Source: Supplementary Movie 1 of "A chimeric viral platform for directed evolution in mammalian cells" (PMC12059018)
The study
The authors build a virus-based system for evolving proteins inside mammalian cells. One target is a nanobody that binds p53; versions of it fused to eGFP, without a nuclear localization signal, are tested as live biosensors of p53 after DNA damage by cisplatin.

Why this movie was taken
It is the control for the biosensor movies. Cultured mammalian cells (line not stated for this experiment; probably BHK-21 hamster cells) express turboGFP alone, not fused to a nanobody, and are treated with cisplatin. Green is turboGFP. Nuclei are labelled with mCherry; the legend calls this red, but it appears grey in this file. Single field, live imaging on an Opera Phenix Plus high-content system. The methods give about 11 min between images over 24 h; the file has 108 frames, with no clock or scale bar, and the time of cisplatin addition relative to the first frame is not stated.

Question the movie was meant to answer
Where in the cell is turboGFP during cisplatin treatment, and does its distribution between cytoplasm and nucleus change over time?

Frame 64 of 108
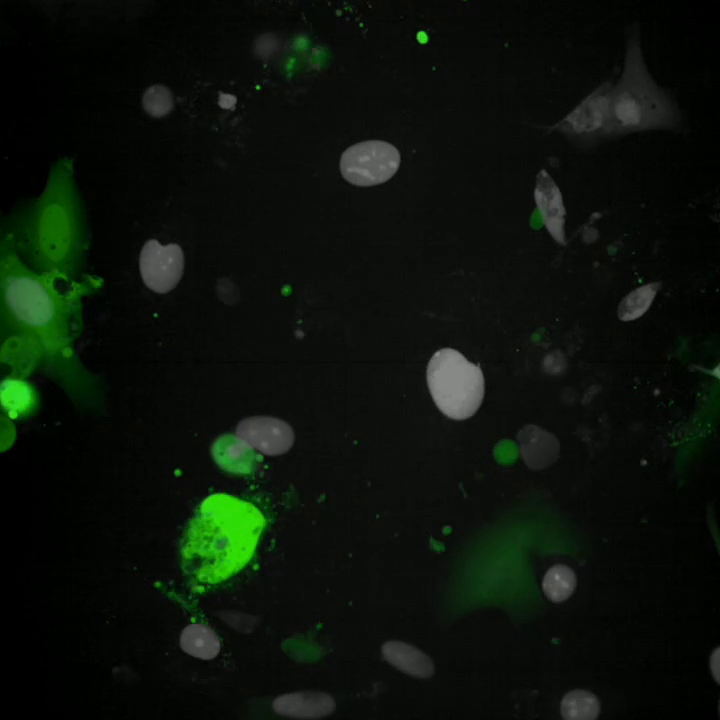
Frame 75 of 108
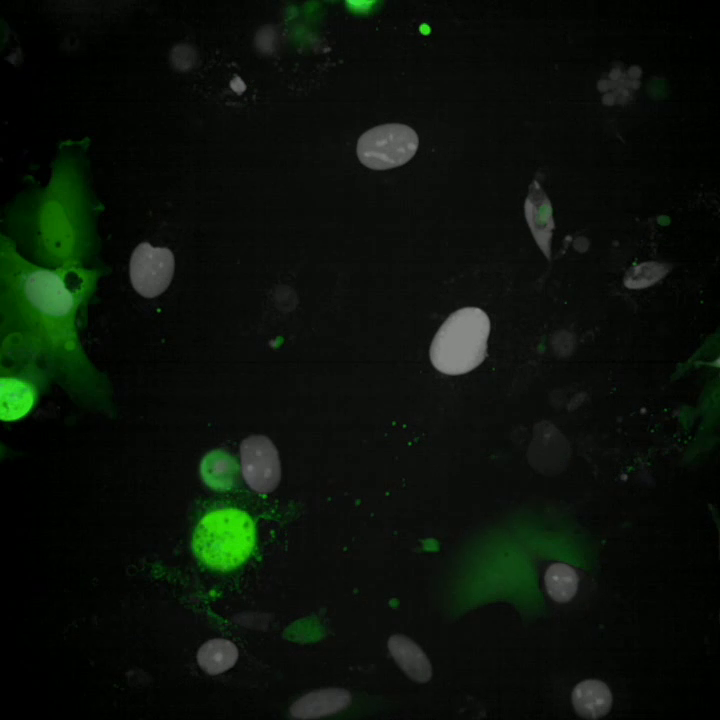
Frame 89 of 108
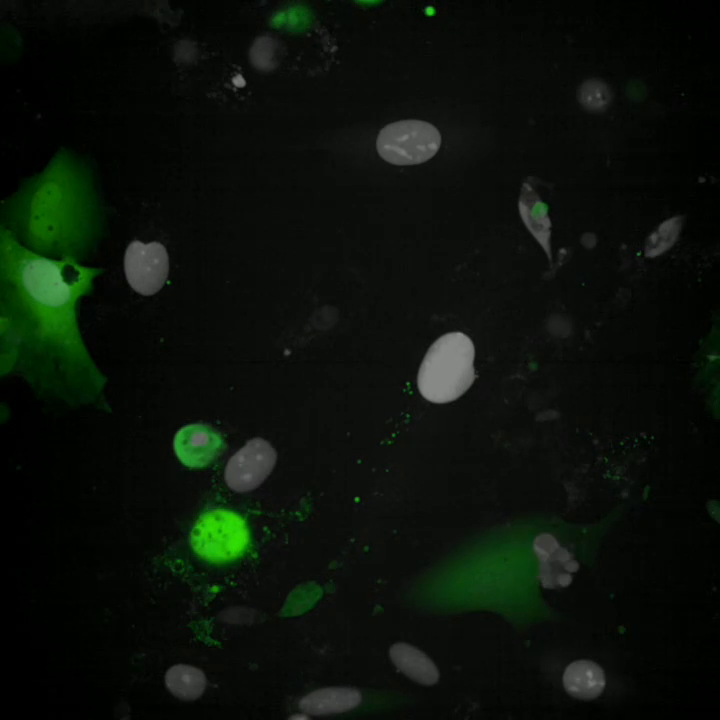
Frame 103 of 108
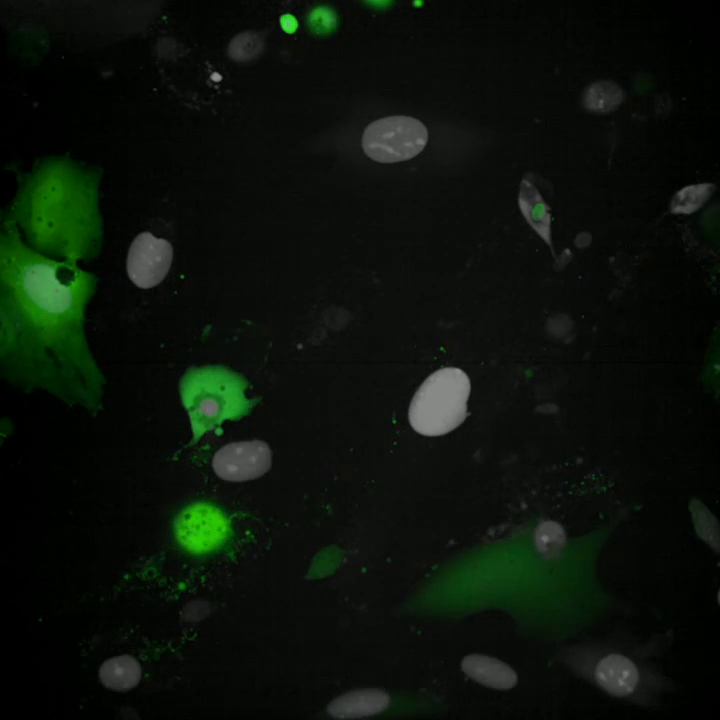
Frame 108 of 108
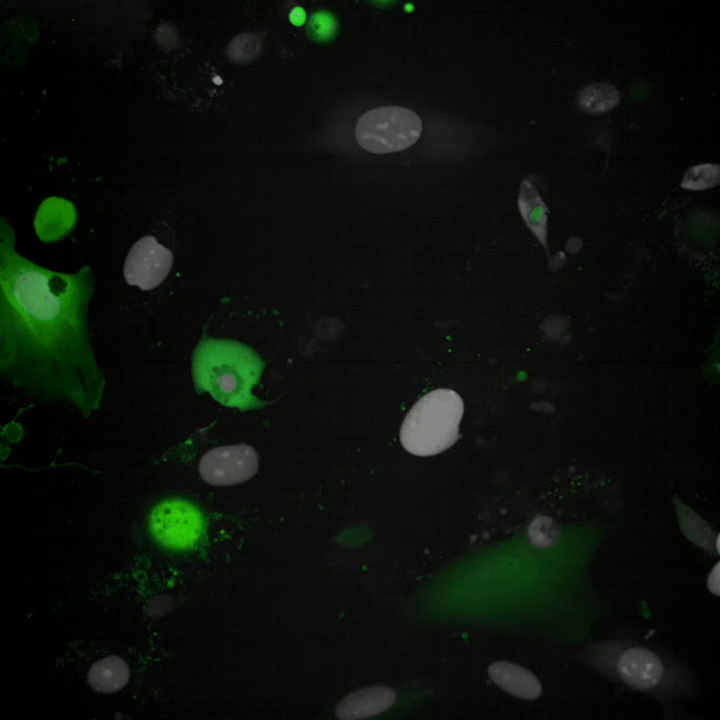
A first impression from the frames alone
A motile cell carries a small, turboGFP-poor mCherry body inside a dim ring. Seen: before collapse turboGFP filled a large mCherry nucleus; afterwards a much smaller mCherry disc with little turboGFP is surrounded by a dimmer turboGFP ring. Inference: this could be a condensed nucleus excluding the dimeric reporter, with an organelle-crowded zone around it, or a nuclear remnant in a vacuole of a nearly enucleated but motile cell. It is the clearest compartment change in the control and opposes the nuclear gain expected of a p53 sensor.

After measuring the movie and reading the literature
A shrunken nucleus inside a cell that respread
One drug-treated cell that the paper shows collapsing later flattens and moves again around a small, probably condensed nucleus, but whether that nucleus really lacks green protein cannot be read because the movie's overlay hides green under bright grey.

What cannot be tested comes first. There is no DNA, caspase or organelle marker, no z-stack and no separate green channel after 5:32. Nuclear identity, cause of collapse and true turboGFP level in the late disc are therefore inferences.

One cell is at issue, and the authors arrow it in their turboGFP control. It collapses into blebs between frames 15 and 16 and rounds up; Fig. 4g and Supplementary Fig. 8 follow it to 5:32, frame 28, and stop. It stays round until about frame 89, then spreads, doubling its area from 1985 to 4142 px by frame 108, and moves away. Continuity before frame 83 rests on viewing frames. It is 1 of 4 green cells noticed collapsing in this movie; the other three did not respread.

The small central body is real: about 230 px against 1290-1684 px for the earlier nucleus, and brighter in mCherry. It moves with the cell and is separate from the neighbour's spotted nucleus. A condensed nucleus is the plainest reading. Against it, only about 30% of the mCherry display signal remains by a crude estimate, and the body grew from 121 to 234 px at fixed threshold between frames 77 and 97. The ring is real too, about 23% below peak cytoplasm, absent before collapse and appearing on flattening. Crowded organelles would explain it; this is untested.

The turboGFP-poor centre is not established. In a second turboGFP cell the nucleus looks purely grey in this file (R = G = 134 or 97), yet the authors' GFP-only panel shows turboGFP in it. That is one nucleus. Across 49 nuclear edges additive overlay overpredicts green by a median 31, but a strict max overlay underpredicts by 25, so the exact blending is unknown. The disc sits near the apparent floor, giving only a bound of about 70% of peak cytoplasm. At frames 79-84 green was readable in the disc and close to its surroundings; it fell to about 104 by frame 88, before flattening, so modest real depletion remains possible.

Neither other movie shows the full sequence. Each has partial look-alikes, judged by eye.

The paper reports the collapse and not the sequel. Recovery from blebbing and condensation is known; the nearest opened paper, PMC10329692, has nuclei regaining normal form after washout. What is left as new is one cell that respread with a still-small nucleus. The practical lesson is that nuclear turboGFP should not be judged from this merged file where mCherry is bright.

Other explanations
1. Real turboGFP depletion in compacted chromatin: disc green falls from about 121 to 104 over frames 81-104 while the peak of the surrounding cytoplasm rises to 150-160, which permits a depletion of 30% or more relative to that peak. Against: the adjacent ring is nearly as dim, the fall coincides partly with flattening and the overlay floor hides the value. Part of the fall (to about 104 by frame 88) precedes flattening at frame 90 and speaks for this rival. Modest depletion 0.4; near-complete exclusion 0.1.
2. Nuclear remnant in a vacuole of an almost enucleated cell: for, the 6-7-fold area loss and roughly 30% residual mCherry signal; against, the ring still holds about 75% of peak cytoplasmic green. 0.15.
3. Another cell's nucleus or an engulfed body: the neighbour's spotted nucleus stays separate and is left behind while the disc moves with the green cell; brief occlusions mean it is not excluded. 0.07.
4. Focus, bleaching or gain change: saturated mCherry stays at 135 in nine frames, but focus may contribute to the disc's apparent growth; it does not explain the small body. 0.03.

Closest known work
Nearest paper opened (passages): PMC10329692. Neuronal cell lines recover from ethanol-induced blebbing, shrinkage and nuclear condensation after washout. Same: reversal of blebbing and shrinkage. Different: there nuclei regain normal form and the stress is removed; here one cell respreads with a still-small nucleus and no washout is described. Only that mismatch is left as possibly new.
PMC6170572 (opened, passages): review of anastasis listing reversal of blebbing, shrinkage, nuclear condensation and apoptotic-body formation.
Abstract or opening only: PMC7184752 (nuclear envelope becomes more permeable in apoptosis, which argues against simple barrier exclusion); PMC12341899 (enucleated cells can migrate, so motility does not prove a working nucleus); PMC9359995 (chromatin compaction and nuclear shrinkage in apoptotic neurons).

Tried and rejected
Green minus red as turboGFP: rejected because it assumes additive overlay, which fails on the right-hand control nucleus. Strict max overlay: favoured for clamped pixels but not proved; it underpredicts G by a median 25 over 49 edges. Automatic body tracking before frame 83: failed by merging with a bright neighbour. Nuclear volume: not attempted, no z-stack and compressed display values. Three searches returned no close match to a motile recovered cell with a condensed nucleus. All 40 calls were used, so no further test or unopened file could be added at this check.

